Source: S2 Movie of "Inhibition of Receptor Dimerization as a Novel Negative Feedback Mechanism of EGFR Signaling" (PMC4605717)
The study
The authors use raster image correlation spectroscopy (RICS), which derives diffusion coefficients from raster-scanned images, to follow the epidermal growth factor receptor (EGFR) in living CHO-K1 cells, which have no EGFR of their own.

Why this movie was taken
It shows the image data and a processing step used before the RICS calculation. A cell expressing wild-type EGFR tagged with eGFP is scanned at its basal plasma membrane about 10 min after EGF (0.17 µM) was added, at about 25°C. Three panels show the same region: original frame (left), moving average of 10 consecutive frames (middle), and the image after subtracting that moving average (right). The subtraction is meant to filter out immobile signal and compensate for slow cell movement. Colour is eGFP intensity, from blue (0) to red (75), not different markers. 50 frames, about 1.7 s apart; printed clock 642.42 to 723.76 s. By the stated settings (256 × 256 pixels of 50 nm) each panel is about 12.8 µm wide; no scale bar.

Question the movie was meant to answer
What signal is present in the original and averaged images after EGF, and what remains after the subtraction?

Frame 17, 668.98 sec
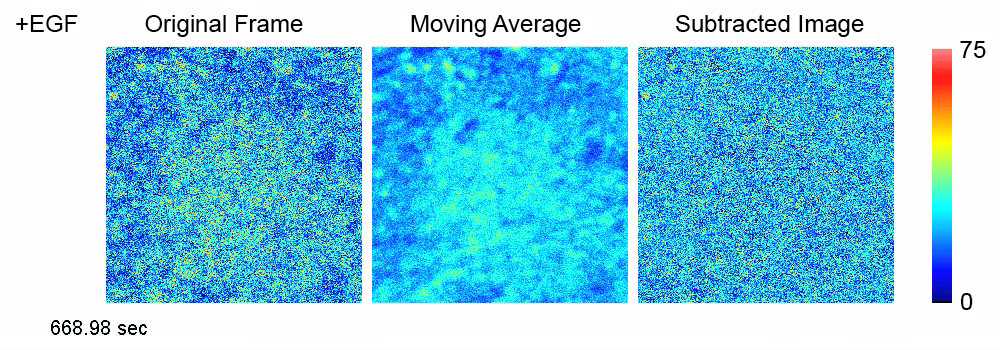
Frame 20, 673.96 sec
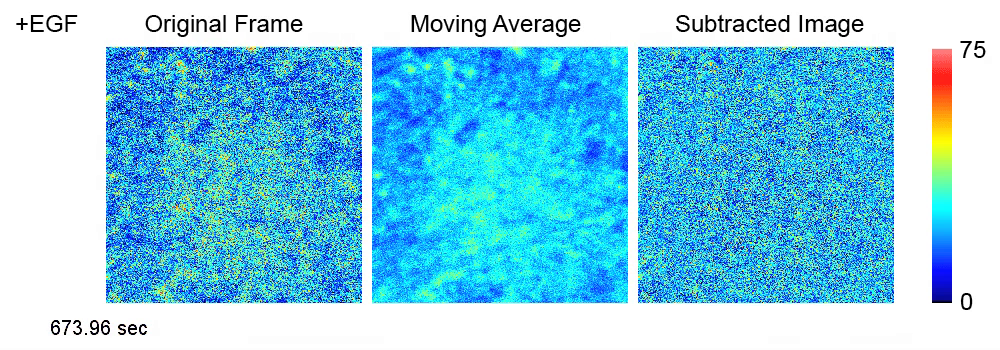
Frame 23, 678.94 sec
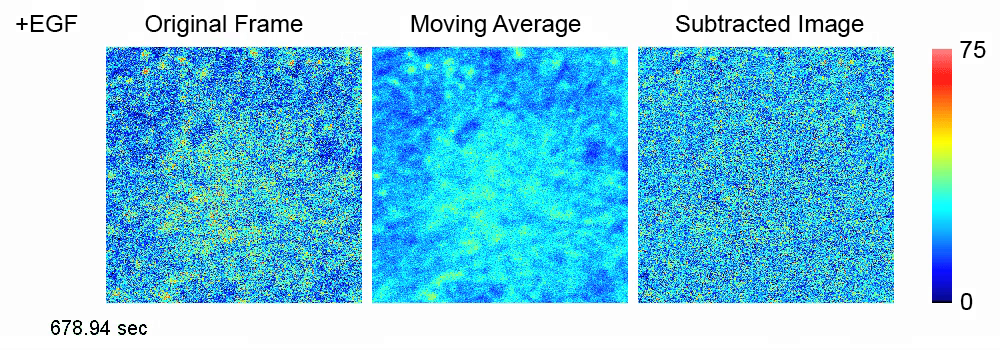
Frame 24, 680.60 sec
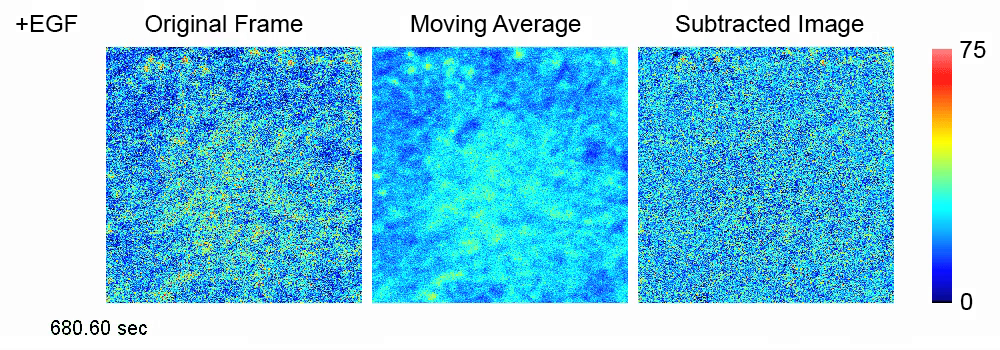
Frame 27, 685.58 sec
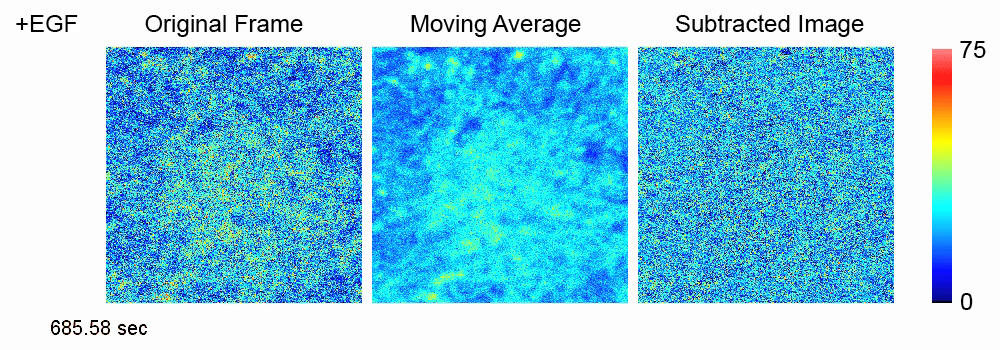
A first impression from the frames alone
One EGFR-rich punctum enters, pauses for tens of seconds, then travels inward in steps while its neighbours stay put. Seen: the spot comes in from the border (668.98 to 678.94 s), sits about 0.4 µm inside it until about 702 s, then advances about 0.9 µm by 723.76 s, roughly 40 nm/s on average. A neighbouring punctum stays within about 0.1 µm. In the averages its centre moves progressively deeper. Inference: pause then run, against a static background, suggests a tethered EGFR carrier being released, or a cluster coupling to a moving cytoskeleton. 40 nm/s is slow for typical microtubule motors (known to reach hundreds of nm/s) but plausible for actin-linked transport or for interrupted motor runs. Such movers escape subtraction when they step and could add a slow component to RICS.

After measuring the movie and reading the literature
A receptor spot drifts slowly into the cell
About ten minutes after EGF, one bright receptor spot in one cell, probably an endosome, enters the scanned area and drifts about 1.2 micrometres inward at tens of nanometres per second, and a part of its signal survives the background subtraction.

After EGF the receptor enters endosomes, and in this movie bright receptor patches lie along the upper edge of the scanned basal membrane. Does one of them enter, halt and then travel inward alone?

One spot, in one cell, does enter and move inward. I tracked it in the raw scans, because the middle panel is a centred ten-frame mean. It passes the fit criteria in 29 of 30 frames and covers about 1.2 um, with slopes of 34, 0 and 39 nm/s in three apparent phases. Localisation error is about 25-30 nm, and diffusion with the same steps rarely gives such a displacement, though the spot was selected for moving.

Two parts of the claim do not hold firmly. The pause is undecided: shuffled steps fit as well in about 30% of trials, and the test had only even odds of detecting a true pause. And not all neighbours stay put. A punctum 4.5 um away does in this period, but the nearest patch shifts inward about 9 px just as the spot resumes, which only 1 of 34 well-matched blocks elsewhere does. The patch then stops while the spot continues, and the membrane ahead does not move. Shared local movement may carry part of the path, not all of it.

The simplest explanation is an EGFR-carrying endosome near the membrane in slow inward movement. Identity, motor and tether are untested: there is no marker, inhibitor or z-series. Before EGF none of 14 tracked puncta moved as far, against 1 of 9 after, too few to show that EGF matters.

The authors already call these structures endosomes and say their slow movement was subtracted; no figure opened tracks one. Interrupted movement of EGF vesicles and early endosomes is known. What remains is one track and one number: 27% of the spot's brightness survives subtraction in the run. Synthetic spots handled alike leave 1% if static and 17-35% if moving. The lower value in the apparent pause, 11%, is not clearly different. Masking the spot changes the recomputed correlation by 1-4%, against up to 2% for a control mask, so the proposed slow RICS component is not supported for this spot. The finding is ordinary and largely in the source.

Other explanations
1. Local cortical or membrane flow shared with the nearest patch (about 20%). For: the patch shifts about 9 px inward together with the punctum, a shift seen in 1 of 34 well-matched other blocks. Against: the patch then stops while the punctum goes on; blocks ahead and the (55,20) punctum do not shift; the patch is diffuse and its bright focus may redistribute.
2. Pure diffusion of a slow vesicle (about 5%). For: noisy steps, selected spot. Against: net displacement P 0.0001-0.002.
3. Ruffle, ventral fold or focus change (about 5%). For: no z information. Against: spot stays compact, no matching whole-field change.
4. Identity swap or averaging artefact (under 3%): raw-frame tracking in 29 of 30 frames speaks against it.
5. Stage or cell drift: rejected, whole-frame shift 0 px.

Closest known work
Nearest: PMC4605717 (source, opened): same movie, slow endosome movement stated and held to be subtracted. New here: one track with speed, and a measured residual.
PMC3447934 (opened): EGF-quantum-dot vesicles in A549 cells alternate directed and non-directed phases; directed segments lost with nocodazole. Same kind of motion; differs in cell, 37 C, 10 Hz.
PMC3167862 (opened): Rab5 endosomes switch between runs and rests, long inward passages need dynein; much faster.
PMC7889693 (opened): EGF-APPL1 endosomes move by dynein to the perinuclear region within ten minutes.
PMC8394768 (opened): slow and fast endosome populations.
Search result only: PMC5469940 and PMC2533098 (myosin VI and Vb tether peripheral endosomes), PMC12937800 (pause and run).

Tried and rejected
Drift: 0 px whole-frame, at most 2 px by halves. Single-particle fit of the (55,20) punctum wandered to other puncta, so its a check numbers are void; replaced by fixed apertures and windowed centroids. Residuals at unsmoothed positions (16-36%) are biased up by noise; the smoothed track and synthetic controls replace them. Large matches at low r or at the search limit were not used. Chroma subsampling makes colour-to-value conversion approximate and inflates the shortest-lag correlation. The correlation test is not the authors' SimFCS fit and gives no D. Pause against steady drift: undecided.

